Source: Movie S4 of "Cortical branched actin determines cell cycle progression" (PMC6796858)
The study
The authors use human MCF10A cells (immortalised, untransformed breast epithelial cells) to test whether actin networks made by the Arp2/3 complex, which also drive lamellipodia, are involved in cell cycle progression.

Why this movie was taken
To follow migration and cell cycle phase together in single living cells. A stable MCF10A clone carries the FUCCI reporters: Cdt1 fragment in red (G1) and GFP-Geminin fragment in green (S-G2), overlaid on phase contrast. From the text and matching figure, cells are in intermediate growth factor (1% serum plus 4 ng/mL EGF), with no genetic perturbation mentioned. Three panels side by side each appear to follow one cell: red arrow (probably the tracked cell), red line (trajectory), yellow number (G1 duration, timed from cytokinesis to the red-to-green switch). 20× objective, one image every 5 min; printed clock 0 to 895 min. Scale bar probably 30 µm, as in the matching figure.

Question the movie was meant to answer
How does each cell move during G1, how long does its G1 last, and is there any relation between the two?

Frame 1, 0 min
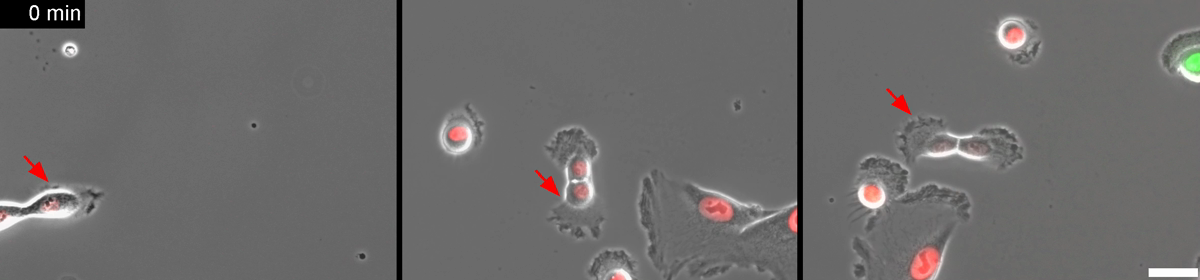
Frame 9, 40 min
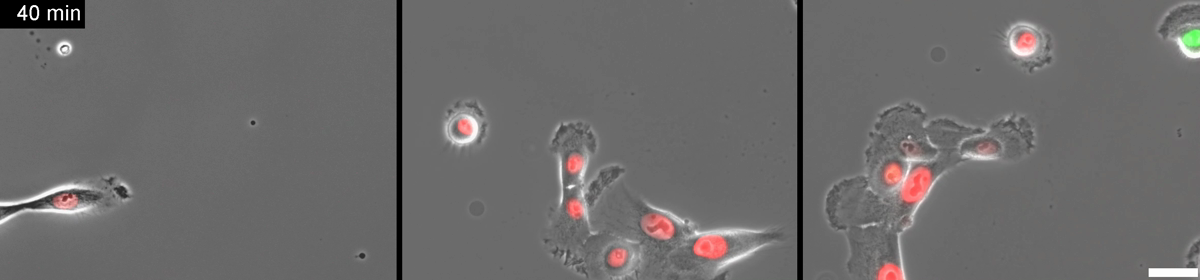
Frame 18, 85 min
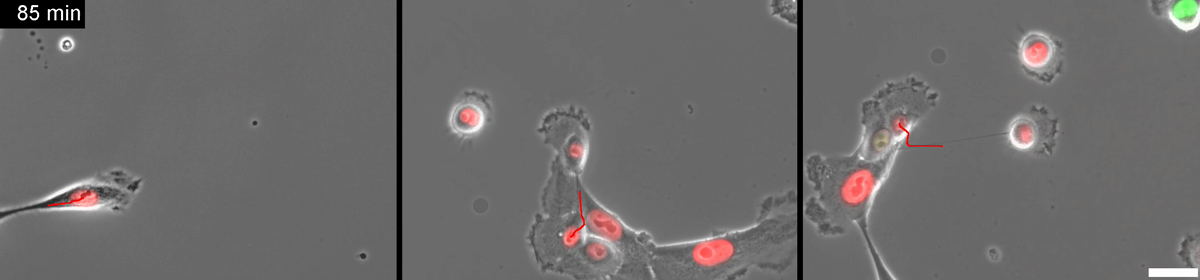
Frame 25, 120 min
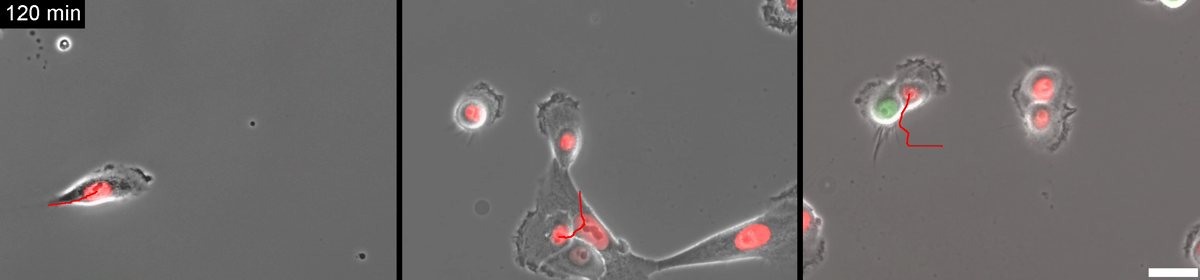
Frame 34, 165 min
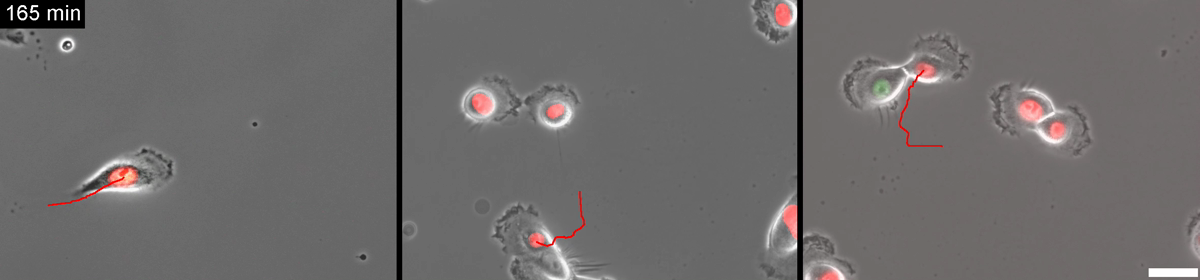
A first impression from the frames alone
In both trackable sister pairs, the sister that exits G1 earlier takes the straighter path. The annotation scores three cells, but two unmarked sisters can be followed from the same birth. The right sister loses Cdt1 at about 240-280 min. Read roughly from the contact sheets, it moves nearly straight, with net displacement about 0.9 of a coarsely sampled path by 255 min; its marked sister scores about 0.6 over the same time. The middle sister loses Cdt1 at about 365-380 min with a ratio of about 0.8, against about 0.6 for its marked sister. The sisters share a mother, medium and equal elapsed time, so the comparison avoids the objection that longer tracks have more time to turn. It raises the usable cells from three to five and supports persistence over speed as the correlate of G1 length. Ratios are coarse, the sisters' G1 end is judged by Cdt1 loss, and causation is not shown.

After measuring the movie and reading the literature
Sisters' straightness gap comes from just after birth
In both sister pairs of this movie the cell that leaves the first cell-cycle phase sooner has the straighter path when measured from birth, but leaving out the first 80 minutes, while the sisters are separating and touching neighbours, removes or reverses the difference.

The tests that matter most cannot be run here: this movie holds two usable sister pairs, its fluorescence is display-scaled, and nothing is perturbed. The one decisive test that can be run, free migration after separation, went against the claim in both pairs.

Two of the three marked MCF10A cells have a sister that stays in view. Each sister pairs briefly with a larger bystander but can be followed. The order of G1 exit by Cdt1 loss is as reported: about 245 min against 820 in the right pair, and 365 against about 550 in the middle.

From birth, the early sister is straighter in 2 of 2 pairs at 15-min sampling (0.84 against 0.59; 0.74 against 0.55). The middle pair ties at 5-min sampling and by autocorrelation area. When the first 80 min are left out, the advantage is gone in 2 of 2, and at several later starts the late sister is straighter. It is also the faster cell in both. The authors' drawn lines show the same early bend in the marked cells.

So what is seen is a difference made in the first 40-80 min. Its cause is untested. Neighbours meet the marked cells near the leading side and reach the unmarked sisters behind or beside them, which could explain the turns. Total contact time, which I first suspected, is nearly equal: about 175 against 185 min on the right and 260 against 245 in the middle, late against early.

One pair in the control half of Movie S1 speaks for the first reader: the early sister stays straighter even after three hours are dropped, although its late sister touches neighbours almost throughout. Across three pairs, straightness independent of the birth period therefore holds in 1 of 3.

Anyone timing G1 from this movie should note a step in displayed green. At 530 min in the middle panel and 815 min in the right, green appears in one frame in the marked cell and bystanders together, and two newborn cells turn orange and then fade. Its origin, acquisition or display, is unknown. Displayed Geminin would make the middle sisters tie; Cdt1 loss still orders them.

The nearest paper is the source itself (PMC6796858), which plots the relation across 39 cells (Fig. 4d). I found no sister comparison in the passages, Fig. S3 or Fig. S9. What is left as new is small: the from-birth sister difference depends on the period just after division.

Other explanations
1. Persistence is a within-pair correlate of G1 length. For: 3 of 3 pairs from birth at 10-min or coarser sampling. Against: 0 of 2 Movie S4 pairs from 80 min, a tie in the middle pair at 5-min steps and by autocorrelation area. About 20%.
2. Total non-sister contact time sets both turning and G1 length. Scored by eye: right, late about 175 min vs early about 185; middle, late about 260 vs early about 245. Essentially equal in 2 of 2, so not supported here; only the Movie S1 pair fits. About 5%.
3. Where contact occurs (front or rear) matters for turning. Fits 3 of 3 by eye, not scored blind; any link to G1 is untested. About 10%.
4. Speed: the early sister is slower in 2 of 2, so faster migration does not go with shorter G1 in these pairs.
5. Identity swap and drift: not supported (continuity; debris jitter about 0.5 px). 
6. Display artefact makes the G1 order: rejected for Cdt1 loss, but it leaves the exact 530 and 815-820 min times uncertain.

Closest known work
Nearest: PMC6796858 (source, opened): the same inverse relation between different cells over each cell's own G1. Left as new: comparison of sisters over equal windows, and its dependence on the first 40-80 min. PMC8703172 (opened in part): daughters of one mitosis make asynchronous proliferation-quiescence decisions (3T3, prostate cancer); no persistence in passages read. PMC9413677 (opened in part): sister asynchrony and migration by tracking fibroblasts, not linked within pairs in passages read. PMC11568829 (opened in part): MCF10A, vinculin-Arp2/3 affects persistence and density-dependent cycle entry; no sister pairs found. PMC7018508 (search opening only): lineage correlations of cycle duration. No within-sister persistence-G1 test in searches 20-22 and 27-29 (open titles and abstracts only).

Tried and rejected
My earlier idea that late sisters have longer total contact: scored on closer frames and withdrawn, because neighbouring lamellae also lie against the unmarked sisters (right about 175 vs 185 min, middle about 260 vs 245). Identity swap. Stage jitter. Centroid noise of 1.5 px does not remove the from-birth difference at 10-min or coarser steps, but at 5-min steps the middle pair is not resolved (early straighter in 0.38 of noise runs). Positive control: authors' lines score 1.0 for the 300-min cell and 0.45 and 0.19 for the longer G1 cells, over unequal durations. Cannot be run here: many sister pairs, blind contact scoring, raw fluorescence, perturbation.

